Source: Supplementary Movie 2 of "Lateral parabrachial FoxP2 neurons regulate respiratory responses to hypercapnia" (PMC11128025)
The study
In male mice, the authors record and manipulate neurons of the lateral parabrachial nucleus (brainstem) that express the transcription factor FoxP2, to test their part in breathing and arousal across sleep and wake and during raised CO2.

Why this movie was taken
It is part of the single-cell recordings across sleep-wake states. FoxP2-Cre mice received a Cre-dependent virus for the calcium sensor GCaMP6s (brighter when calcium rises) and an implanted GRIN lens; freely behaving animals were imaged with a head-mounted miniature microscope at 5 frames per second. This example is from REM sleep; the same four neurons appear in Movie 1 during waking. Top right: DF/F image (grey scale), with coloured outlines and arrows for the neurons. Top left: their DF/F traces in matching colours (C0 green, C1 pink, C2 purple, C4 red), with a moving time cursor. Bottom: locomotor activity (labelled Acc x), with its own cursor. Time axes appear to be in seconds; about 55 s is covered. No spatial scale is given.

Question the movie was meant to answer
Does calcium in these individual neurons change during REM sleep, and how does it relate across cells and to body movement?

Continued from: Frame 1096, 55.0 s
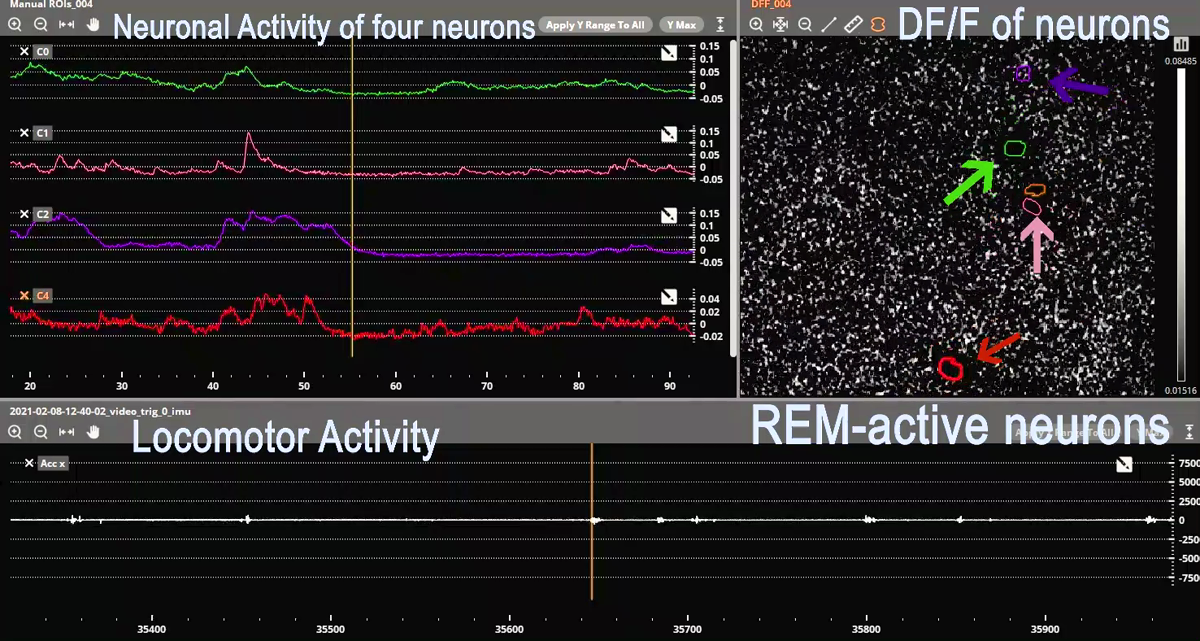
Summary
Parabrachial FoxP2 neurons receive visceral and CO2-related signals and, in other work, send glutamatergic projections to medullary respiratory groups [PMC6497806, PMC10317500], so they could drive breathing. Firing admits calcium, GCaMP6s brightens, and slow sensor decay turns spike trains into visible bouts.

During this scored REM period, the neurons took turns in shifting partnerships. C0 began bright, perhaps partly an effect of recording onset, and C1 fired a bout with three shrinking peaks that ended by about 6 s. C0 and C4 peaked together near 8 s. C2 switched on near 13 s with a weaker C1 bout, C4 stayed modestly raised from 14 to 18 s, and C0 and C2 rose together from about 19 s. C2 peaked at 23.5 s while C0 was nearly dark; by 28 s C0 was bright and C2 silent. All four were near baseline from about 35 to 40 s. A second run followed: C2 and C1 started at 40.2 s, C0 and weakly C4 joined by 41 s, C1 burst near 44 s, and C4 fired between 44.5 and 51 s. C2 shut down last, from 53 to 55 s. Intermittent, partly shared drive with differing thresholds probably explains this.

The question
The movie answers partly. It clearly shows calcium changing in individual neurons during scored REM: C0 is bright at 0.0 s, C2 at 43.2 and 48.1 s, and all four are dark at 55.0 s. Across cells, bouts overlap but are not locked: C0 is active without C2 at 28.0 s, and C2 without C0 or C1 at 48.1 s. From 5 to 53 s the traces correlate only weakly, from about −0.1 for C0 with C2 to 0.4 for C1 with C2. The bouts accompany no detectable movement; the accelerometer stays flat until a small deflection at the cursor at about 55 s, after activity has fallen, and that deflection is far smaller than those drawn for waking in Movie 1. Its compressed axis and single channel could miss twitches. One episode, without EEG, EMG or respiration, cannot establish REM selectivity or a link to breathing.

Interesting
C2 holds calcium for more than ten seconds (about 40.5–53 s), dipping and recovering but never clearing, whereas C1 makes a burst that clears within about three seconds. They may differ in excitability or input. The contrast is clear here, but its cause is a guess. Slice recordings of identified FoxP2 cells, or repeated REM episodes, would test it.

Activity comes in two runs separated by a lull in all four cells (about 35–40 s), and all four restart within about a second. An unselected patch beside C0 brightens during the lull, so the quiet is not total. This could reflect phasic and tonic REM, or breathing irregularity. The lull is fairly certain, the link speculative. Imaging with EEG, EMG, eye-movement and plethysmography recordings, aligned over many episodes, would test it.

The last active cell begins to shut down one to two seconds before a slight movement, and the traces beyond the cursor stay low for several seconds. REM may be ending, with drive withdrawn beforehand. Confidence is low, from one event with coarse timing. Aligning many REM-to-wake transitions and twitches to calcium, then silencing FoxP2 cells during REM, would show whether the order is consistent and whether it matters.

